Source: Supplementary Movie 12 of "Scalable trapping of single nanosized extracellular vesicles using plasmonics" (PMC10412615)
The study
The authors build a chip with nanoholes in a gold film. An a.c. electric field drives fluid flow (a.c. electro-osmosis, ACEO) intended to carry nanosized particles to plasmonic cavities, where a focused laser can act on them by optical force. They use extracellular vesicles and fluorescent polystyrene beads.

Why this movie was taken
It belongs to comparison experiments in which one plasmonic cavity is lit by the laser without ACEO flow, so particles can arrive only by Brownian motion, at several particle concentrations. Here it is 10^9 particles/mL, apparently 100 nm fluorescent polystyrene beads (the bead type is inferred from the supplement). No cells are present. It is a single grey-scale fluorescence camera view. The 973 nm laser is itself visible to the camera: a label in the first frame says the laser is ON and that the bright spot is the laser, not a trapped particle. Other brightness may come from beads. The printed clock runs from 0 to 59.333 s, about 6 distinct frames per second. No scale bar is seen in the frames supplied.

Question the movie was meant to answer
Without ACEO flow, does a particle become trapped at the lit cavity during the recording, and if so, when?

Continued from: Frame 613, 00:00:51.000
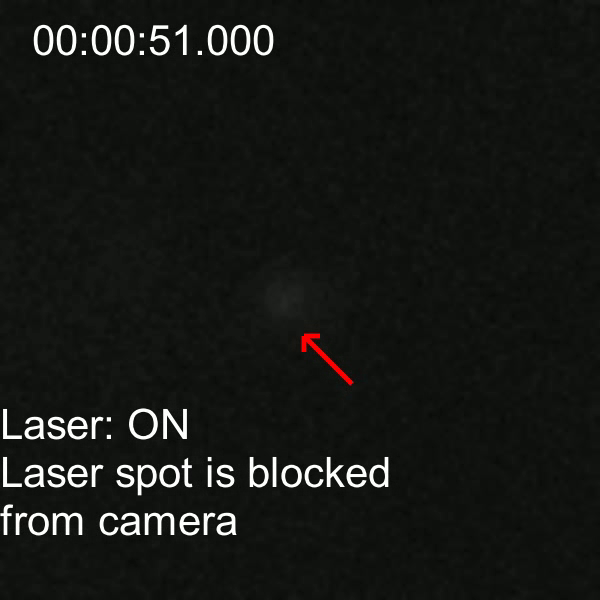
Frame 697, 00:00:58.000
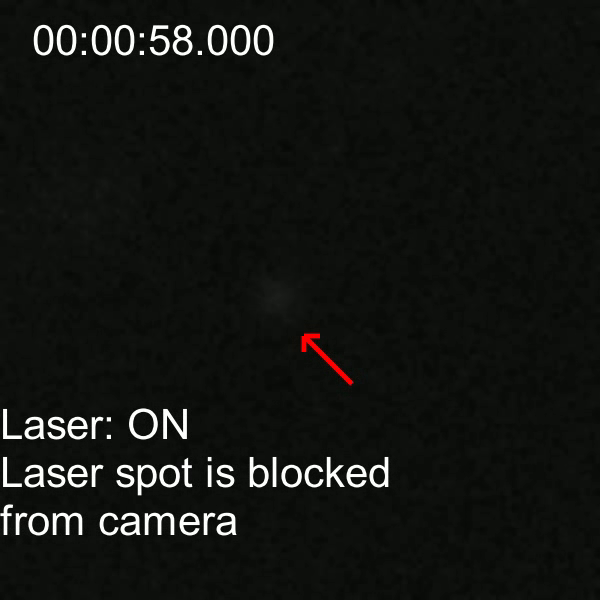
The lit cavity very probably still holds its bead, now about 19 s after capture on the printed clock. The glow beyond the arrow tip is back at its usual place by 51.500 s and stays there, with only small flickers, to 58.000 s, so the bead was not leaving at 51.000 s. A free 100 nm bead should wander roughly 17 µm sideways over the whole hold. The background and the pattern of free beads change abruptly again at 51.666 s, so a second short gap in the recording is possible and the true hold may be longer.

A free bead gives a direct comparison. It lies far to the side at 53.333 s, moves in by 54.500 s, and comes within two laser-spot widths of the held bead near 55.500 s. It then wanders close by, blurs at 56.833 s, sharpens again about two widths away at 57.166 s, and moves off by 57.500 s. It neither joins nor dislodges the held bead, which fits a trap with a reach much shorter than these distances. With the laser still ON, sticking to the gold remains untested.

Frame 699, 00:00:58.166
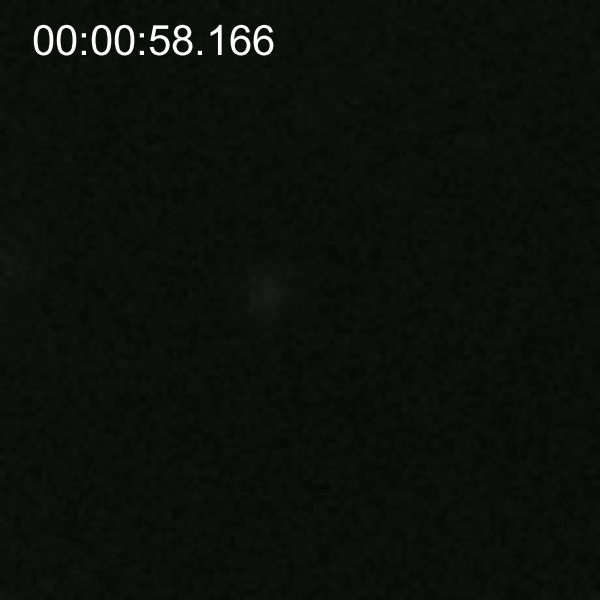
The cavity is probably just losing its bead. At 58.166 s the arrow and the labels saying the laser is ON and blocked from the camera all disappear, and in the same frame the glow shifts by about a third of its width. That is several times more than it had moved at any ordinary moment of the hold, while its brightness hardly changes. The background is steady, so this is not the kind of optical change seen at 51.000 s.

The loss of labels could mark the laser being switched off, though the frame does not say so. A released 100 nm bead would typically diffuse about 1.6 µm sideways in one frame interval, and a displacement of this size is within that range. One frame cannot yet separate release from a large excursion inside the trap: continued wandering would point to optical trapping, while a return and stay would favour a bead still held or stuck.

A faint glow far to the side, cut off by the edge of view, is probably another free bead.

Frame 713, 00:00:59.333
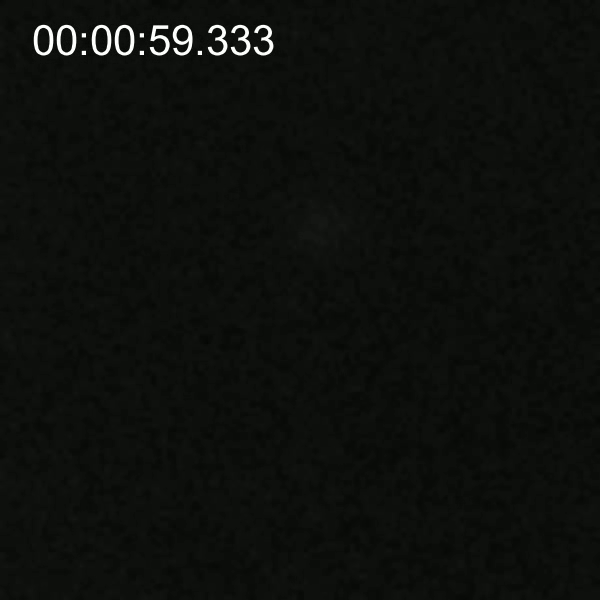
The cavity has very probably released its bead, which is diffusing away as a free particle. The glow leaves its long-held place from 58.166 s, as the laser labels vanish, and wanders in uneven steps about as large as those of the free beads, partly doubling back at 59.166 s. By 59.333 s it lies more than two laser-spot widths away and has lost about half its peak brightness, probably because the bead is also leaving the focal plane, and the cavity site is dark.

This argues against the sticking I had left open: adhesion should have kept the bead in place. The likeliest cause is that the laser was switched off, removing the optical gradient, though no label says so and a chance escape is possible. Stage drift is unlikely given the reversal and the irregular steps.

So Brownian motion alone probably did deliver a bead, but only after about 39 s on the clock, and it stayed about 19 s or longer. One event gives no average waiting time.

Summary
The lit plasmonic cavity concentrates 973 nm light, and its steep field gradient can hold a fluorescent bead (apparently 100 nm) that comes very close. Without ACEO flow, only Brownian motion delivers beads. The cavity appeared empty at first: the bright spots at 0 to 0.833 s and about 12.833 to 16.500 s were best read as laser light, and the site was dark whenever the laser was blocked from view. Free beads wandered around it without steady convergence, and one probably passed over it near 15.666 s and then drifted away. A bead approached from about two laser-spot widths away between 38.000 and 38.833 s and very probably entered the trap at about 39.000 s. It stayed in place until 58.000 s, apart from a disturbed frame at 51.000 s where laser light probably leaked in and part of the recording may be missing. At 58.166 s the laser labels vanished and the bead began to move off, leaving the cavity dark by 59.333 s. This fits release after laser switch-off and argues against adhesion, though switch-off is unlabelled.

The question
Yes, very probably: one bead became trapped without ACEO flow at about 39.0 s on the printed clock and stayed about 19 s, or longer if recording was cut near 51 s. The authors' supplement gives 39.6 s after the laser was turned on, close to this reading. The movie answers the question clearly for the single event. The dark site up to 38.500 s shows the trap empty beforehand; the arrival at 38.666 to 39.000 s shows a bead, not laser light, taking the site; the stationary glow shows holding; and 58.166 to 59.333 s shows departure. The same supplement reports 223 s at 10^8 particles/mL, so the denser suspension loaded sooner, but one event at each concentration cannot give an average waiting time or show how much ACEO would shorten it.

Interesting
First, beads passed beside or over the cavity near 2.333 and 15.666 s without capture, both as broad, out-of-focus halos. Depth may limit capture as much as sideways distance, which would matter for delivering vesicles. Moderate confidence; three-dimensional tracking could measure the capture range.

Second, free beads showed no obvious inward drift while the laser was on, and the captured bead's approach used steps no larger than other free beads sometimes make. Heating may therefore cause little long-range convection or thermophoresis, a useful hint for fragile vesicles, although local heating is untested. Low to moderate confidence, with few linked tracks; compare many tracks with the laser on and off, and measure temperature at the cavity.

Third, the held glow flickered by roughly 7% with no measurable dimming over 19 s, and a second bead came within about two laser-spot widths near 55.500 and 57.166 s without joining. The flicker could be bead motion within the trap or camera noise. The lack of joining most simply means those passes were still outside the trap's reach, though a filled site is possible. Low confidence; faster imaging beside a stuck bead would test the first, and higher concentrations or two-colour beads the second.

